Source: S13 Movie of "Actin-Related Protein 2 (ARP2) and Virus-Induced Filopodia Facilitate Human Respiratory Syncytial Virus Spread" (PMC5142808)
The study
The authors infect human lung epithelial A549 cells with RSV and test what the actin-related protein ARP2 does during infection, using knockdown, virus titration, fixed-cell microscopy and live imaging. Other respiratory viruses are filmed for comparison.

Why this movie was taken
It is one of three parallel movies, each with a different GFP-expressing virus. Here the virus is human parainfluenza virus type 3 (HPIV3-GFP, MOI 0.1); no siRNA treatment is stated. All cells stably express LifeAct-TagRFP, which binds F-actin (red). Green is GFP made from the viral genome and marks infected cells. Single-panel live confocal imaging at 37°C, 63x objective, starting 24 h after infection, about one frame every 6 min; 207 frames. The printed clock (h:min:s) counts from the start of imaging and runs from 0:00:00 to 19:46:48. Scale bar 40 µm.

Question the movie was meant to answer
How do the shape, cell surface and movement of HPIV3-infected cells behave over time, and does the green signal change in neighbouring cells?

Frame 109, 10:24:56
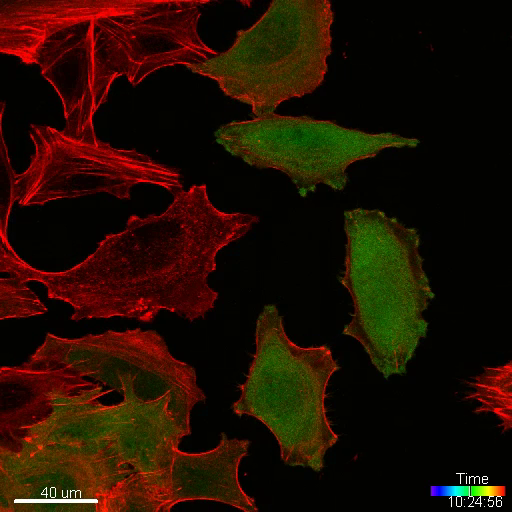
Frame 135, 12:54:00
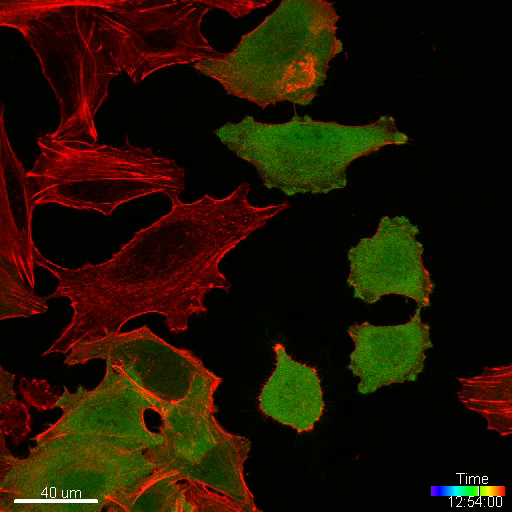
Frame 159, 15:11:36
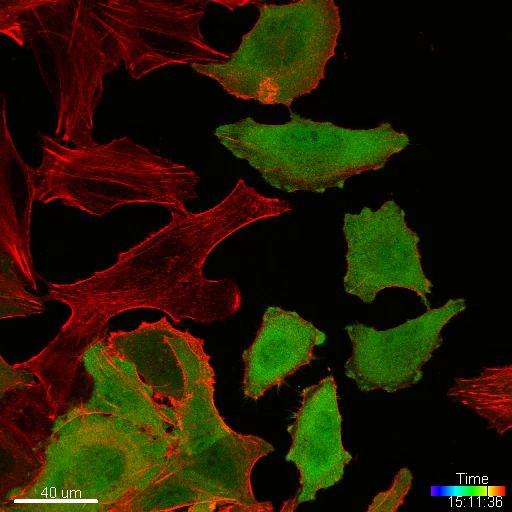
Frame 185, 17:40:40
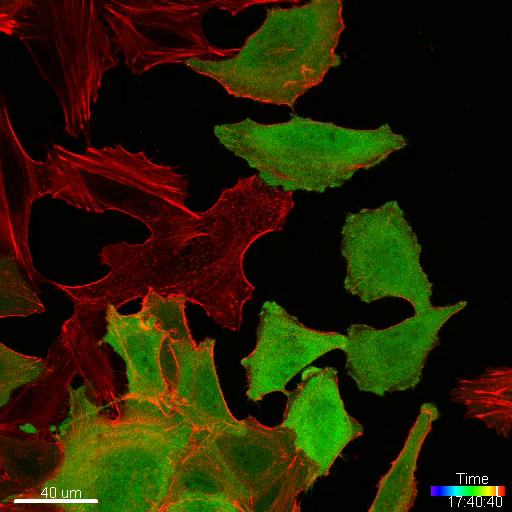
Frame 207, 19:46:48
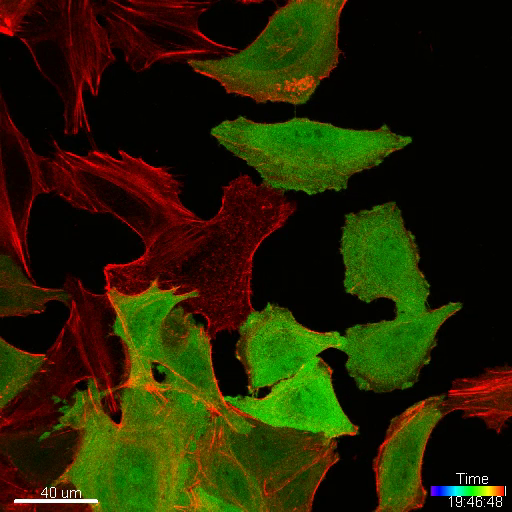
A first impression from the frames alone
Thin inter-daughter link reopens into a broad GFP-filled connection hours after division. Seen: the daughters form at about 11:16 and stay joined by a thread about 2 µm wide or less until about 15:45. The thread then widens steadily to about 12 µm by the end, with no visible actin boundary or GFP step, while a notch remains on the other side. The lower daughter touches a third, brighter infected cell from 15:34, and that contact keeps its GFP step, so it is an internal example of an unfused contact. Inference: a bridge that was never cut may have widened (late cytokinesis regression), HPIV3 fusion protein may have re-fused the sisters, or two spreading sheets may simply overlap. The order, thin for hours and then widening, is not typical of early furrow regression. Equal inherited GFP means cytoplasmic mixing cannot be read from colour.

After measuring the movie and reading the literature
Divided sister cells regrow a broad contact
In one pair of virus-infected sister cells, a thread that lasted about four hours gave way to a broad contact; a faint actin line in part of the later frames suggests that the cells touch or overlap and have not merged, but this movie cannot prove it.

First, what is missing: nothing in this movie can show whether membrane separates the two sisters. There is no membrane marker, z-stack or photobleaching, and the sisters inherit nearly equal GFP (ratio 0.98-1.10).

The shape change is real, in one pair. After division at frames 116-118 the daughters stay linked for about four hours by strands of about 2 µm. From frame 167 a lobe of the upper daughter takes their place and spreads to about 13-16 µm by frame 207.

The statement that no actin boundary is visible goes too far. Averaged frames bring out a thin line at the base of the neck, in line with the lower daughter's free edges. It beat the null in 8 of 10 windows when fitted and scored on the same frames, but in only 4 of 10 when fitted on odd frames and scored on even ones; those four lie at 186-197 and 204-207. Its position was the best of nine parallel shifts in 6 of 6 late windows. A GFP trough was significant in 5 of 10 windows (182-200). Several results weaken this. A line across the lower cell's own spike, where no border exists, scored 0.13-0.36. No ridge was found at 167-169, as the neck formed, and the GFP trough is absent at 201-207. Overlapping sheets could explain that last point, but so could continuity.

Other sister pairs make an ordinary reading plausible. Of six other pairs, three widened their contact after separating or thinning: S12 GFP-negative and S13's second infected pair, both with a plain actin border, and S13's upper GFP-negative pair, where stress fibres hide any border. Three did not: S3 mock, S14 infected and S14 GFP-negative. The only truly mock pair is among those that did not, so a viral contribution is neither shown nor excluded.

Viral fusion has little support. One contact with a brighter infected cell kept its GFP step for about four hours, and HPIV3 is reported to cause minimal multinucleation in A549 cells. Sisters rejoining through a bridge are known in stressed cells, and that remains the main rival. 

The source passages and figures that include HPIV3 do not treat sister bridges. I hold re-spreading with touch or overlap at 75%, and some true reopening at about 20%. What is left as new is a single example.

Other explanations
1) Late regression of an uncut bridge. For: the strand persists until the neck appears at its site; no ridge at 167-169; 6 of 10 held-out windows without a significant line. Against: line and GFP trough in later windows; two separate strands at 163-165. About 14%. 
2) HPIV3 F-mediated re-fusion of sisters. For: infected cells carrying F/HN; the same weak spots in the boundary. Against: the third-cell contact keeps its GFP step for about 4 h (1 contact); the second infected pair keeps an actin border (1 pair); HPIV3 reported to give minimal multinucleation in A549. About 6%. 
3) Focus or display artefact. Against: smooth growth over 40 frames in both channels. About 1%. 
4) Other, for example small pores below a persisting actin cable. About 4%.

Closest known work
Nearest: PMC6721694 (passages read): live imaging of heat-stressed cancer cells with cytokinesis failure and cell fusion, about 0.3-0.4% spontaneous failure in controls; it cites X-irradiated HeLa sisters rejoining through a bridge. Same kind as rival 1; no virus. 
PMC13712803 (passages read): HPIV3, A549, MOI 0.1, 48 h, minimal multinucleation; fixed, no sister cells. 
PMC3268111 (passages read): E-cadherin and hDlg at the midbody, suggested to help form the junction between daughters; no late time-lapse. 
PMC6119192 (abstract only): junction-based lamellipodia make new junctions in endothelium. 
What is left as new: only a single HPIV3-infected example of late sister re-contact, with no established viral effect.

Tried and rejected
Sister GFP equalisation: no power, nearly equal from the start. One-sided ridge z-score: biased, replaced by a two-sided test with matched null, then by a held-out test, which halved the support (8 of 10 to 4 of 10). The claim that the boundary persists from 170 onwards was dropped for this reason. Automatic anchors failed for window 194-197. The µm column of a check was discarded. Searches for virus-linked cytokinesis failure and sister re-fusion gave no viral match.

